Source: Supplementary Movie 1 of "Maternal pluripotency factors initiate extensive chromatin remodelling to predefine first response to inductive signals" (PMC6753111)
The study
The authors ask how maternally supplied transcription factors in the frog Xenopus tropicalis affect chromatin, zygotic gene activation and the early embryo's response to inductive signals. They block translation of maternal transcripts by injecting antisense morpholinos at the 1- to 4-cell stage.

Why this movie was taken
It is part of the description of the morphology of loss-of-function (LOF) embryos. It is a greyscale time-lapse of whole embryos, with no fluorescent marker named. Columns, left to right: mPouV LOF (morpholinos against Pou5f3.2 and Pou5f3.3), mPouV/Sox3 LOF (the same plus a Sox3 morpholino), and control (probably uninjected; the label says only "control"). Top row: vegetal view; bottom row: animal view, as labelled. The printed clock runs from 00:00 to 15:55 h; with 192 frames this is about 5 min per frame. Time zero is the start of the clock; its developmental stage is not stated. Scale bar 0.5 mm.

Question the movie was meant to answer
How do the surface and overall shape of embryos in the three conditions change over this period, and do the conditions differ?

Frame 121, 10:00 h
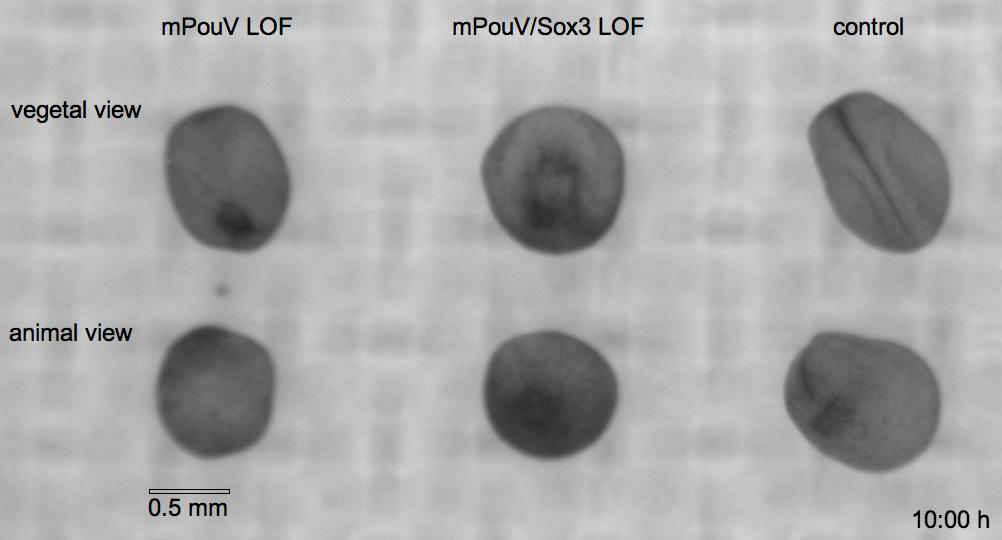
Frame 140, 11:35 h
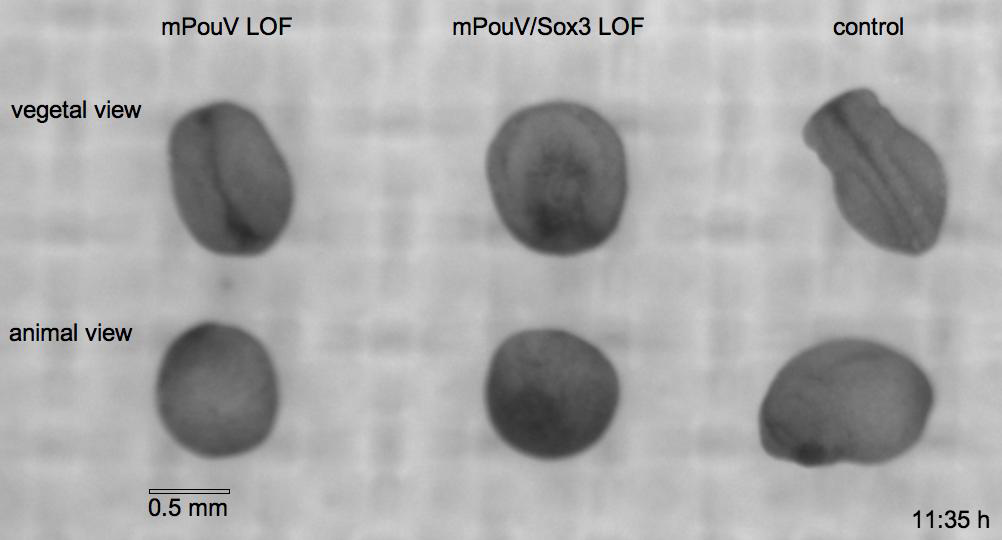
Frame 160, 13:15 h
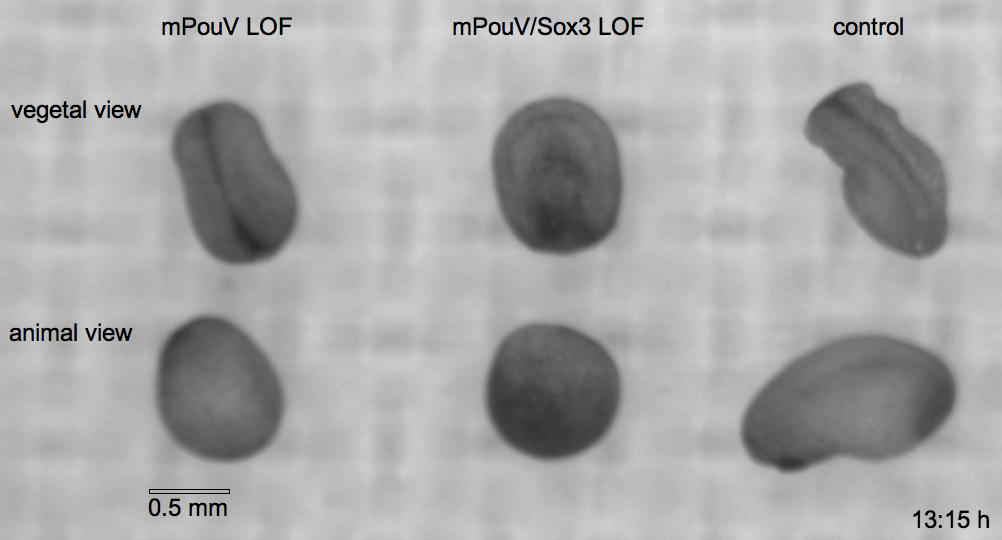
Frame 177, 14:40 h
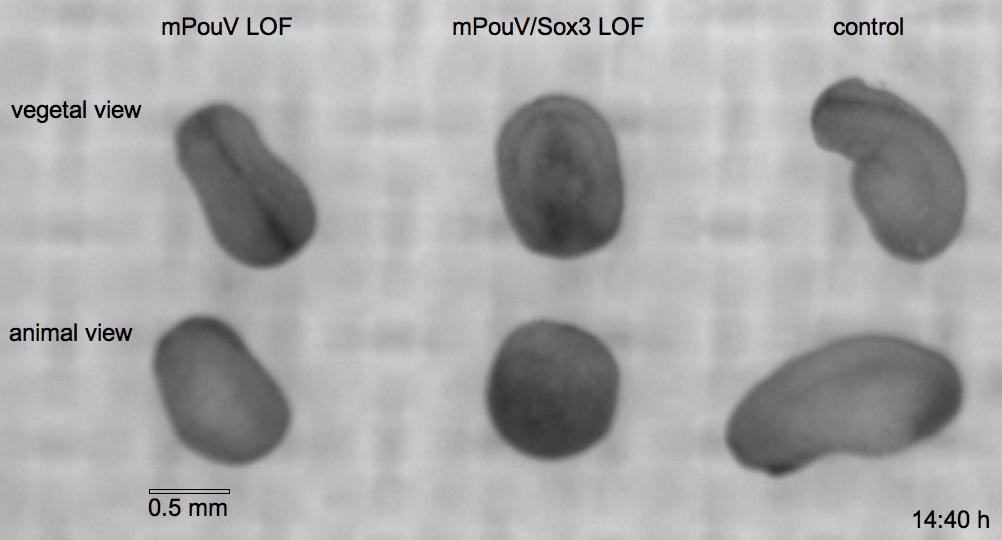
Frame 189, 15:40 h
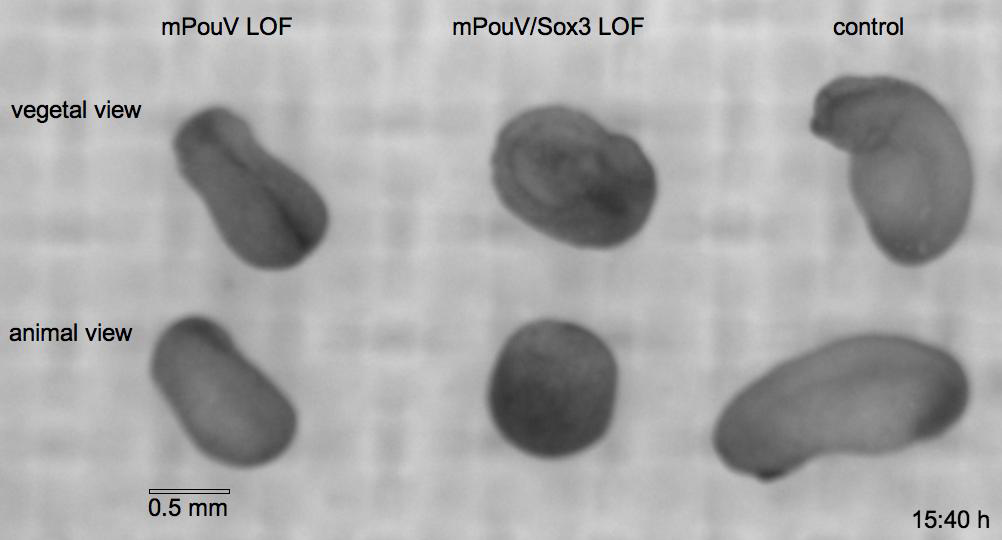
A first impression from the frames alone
Nested concentric bands form around the stalled blastopore and persist. Seen: from about 10:00 pale and dark arcs appear around the ring, and by 12:40–14:40 they form a target-like set of nested ovals that lasts to the end. The notes mention the bands but do not explain them. Inference: ectoderm and marginal tissue may keep advancing against a ring that no longer moves, so the sheet buckles into circular folds. Alternatively the bands could be successive belts of apically constricted or differently pigmented cells, meaning posterior or neural-like identities arranged as rings rather than a midline.

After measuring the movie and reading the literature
Horseshoe bands form around frog's unclosed gastrulation opening
In the one frog embryo filmed from below without maternal PouV and Sox3 proteins, a pale horseshoe with a dark outer line forms around the opening that failed to close; the pattern is really on the embryo, but whether it is folded back and nerve-cord tissue, a simple buckle or flat pigment was not tested.

When a frog embryo gastrulates, a ring, the blastopore, closes over the yolk; the nerve cord then folds along one midline. In the one vegetally viewed embryo lacking maternal PouV and Sox3, the ring did not close. The first reader noticed nested bands around it.

What cannot be done comes first: this is one embryo in one movie, with no sections and no markers, so neither folding nor tissue identity can be tested here.

The bands are real. Outside the old dark lip lies a pale band, a dark line and a paler rim. At the top the line sits at 0.90 of the radius in frame 142 and 0.75 by frame 169. When the embryo turns by about 60 degrees at the end, the pattern turns with it (correlation 0.87, against 0.35 unrotated), so it is not lighting. The animal-view sibling lacks it. It is an open horseshoe, not a full target, and its pale zone is older than 10:00.

Did the ring stall? Roughly, yes. Measured across both sides, to cancel rolling, it narrows from 73 px (frame 61) to 36 (frame 115) and then stays at 25-35. I first said otherwise from one side only; that is withdrawn. Afterwards the pale band narrows sideways, 45.7 to 36.2 px per side between frames 142 and 178, more than the embryo itself. This supports the first reader's picture in part. But the movement is lateral: tracked patches at the top hardly move radially, and the embryo is lengthening (axis ratio 1.04 to 1.34).

My best guess, a little under even odds, is that back and neural tissue, unable to meet at a midline, forms its border around the opening. Control fold lines also draw together, and the paper's fixed double-LOF siblings, 24 of 24, end as a cleft or open cavity with a thick rim. Against it, the paper's early gastrulae lose the neural genes foxb1 and zic1 (9/9 each), and tbxt and sox2 are reduced. The timing match with the delayed mPouV embryo (frames 126-142) is loose: one embryo each, different structures, and one sector is earlier. Buckling, flat pigment belts and internal boundaries remain open.

The paper reports the failed closure, citing this movie, and shows the end state, but not the bands. Open blastopores after POUV, sox8, YAP or Furry loss are published. What is left as new is a modest detail in a single embryo; sections and late in situ hybridisation in siblings would settle it.

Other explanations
(1) First reader's buckling, tissue advancing on a stopped lip: 25%, and not exclusive of a fold. For: lip width is level from about f115 while the lateral pale band narrows from 45.7 px per side (f142) to 36.2 (f178), 21%, against 5% for embryo width in the same sectors (149 to 141 px); the sum of opposite sides cancels roll. At the top the line also goes from 68 to 61 px while the lip stays at 18-21 px. Against: advance is lateral, not from all sides. Patches tracked f100-178 at the top move -1 to +5 px radially, left ones inward 7-19 px, right ones outward 0-14 px; averaged over opposite sides the outer tissue converges only about 5-10 px. The embryo lengthens at the same time (axis ratio 1.04 to 1.34), so lateral narrowing may be ordinary elongation.
(2) Flat belts of pigment or of constricted cells: 15%. Grey levels cannot separate this from relief; relief in siblings speaks mildly against.
(3) Internal boundary (yolk, archenteron, thickness) seen through the surface: 12%. It would rotate with the embryo too, so not excluded.
(4) Lighting, limb shading or focus for the whole pattern: 3%. Limb shading does form the line at r/R above 0.9 before about f124.

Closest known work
Nearest: PMC6753111 (source, opened): same treatment, failed closure and the open-rim end state. Left as new: only the course of the bands (partial arc, late outer line, lateral narrowing) in one embryo.
PMC4228055 (opened): X. laevis depleted of POUV proteins; failed blastopore closure (measured at stage 12) and convergent extension; no later band pattern in the passages read.
PMC12715262 (opened): sox8 knockdown, open blastopores still at tailbud, short embryos; no nested bands in the passages read.
PMC3110623 (opened): YAP morphants arrest with open blastopore.
PMC7987989 (opened): fry morphants, blastopore open past gastrula, chrd domain not converged.
PMC5896886 (opened): forces that close the blastopore.
That axial and neural tissue can split around an unclosed amphibian blastopore is recalled as established knowledge; searches 12, 19, 20, 25, 26, 32, 33 did not give me an opened paper that shows it.

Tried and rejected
Automatic trough count around the circle: fires on limb shading and pigment in every embryo, including both animal views, so it does not discriminate. First crop cut off the top of the embryo, redone. My earlier claim that the ring kept shrinking to about f130 came from one side of a rolling embryo; opposite-side sums withdrew it. My earlier claim that the upper-left drift is mainly roll was too strong: a bilateral part remains. In a check the outer-line width steps down where the detector switches from limb to separate line (for example f115-124 or f133-142), so only values after the switch are used; the straight left-right sector has some misdetections (f133) and is not relied on. Patch tracking follows shading as well as cells; one track fell to correlation 0.61. Bottom-sector lip positions are blurred by the dark patch.

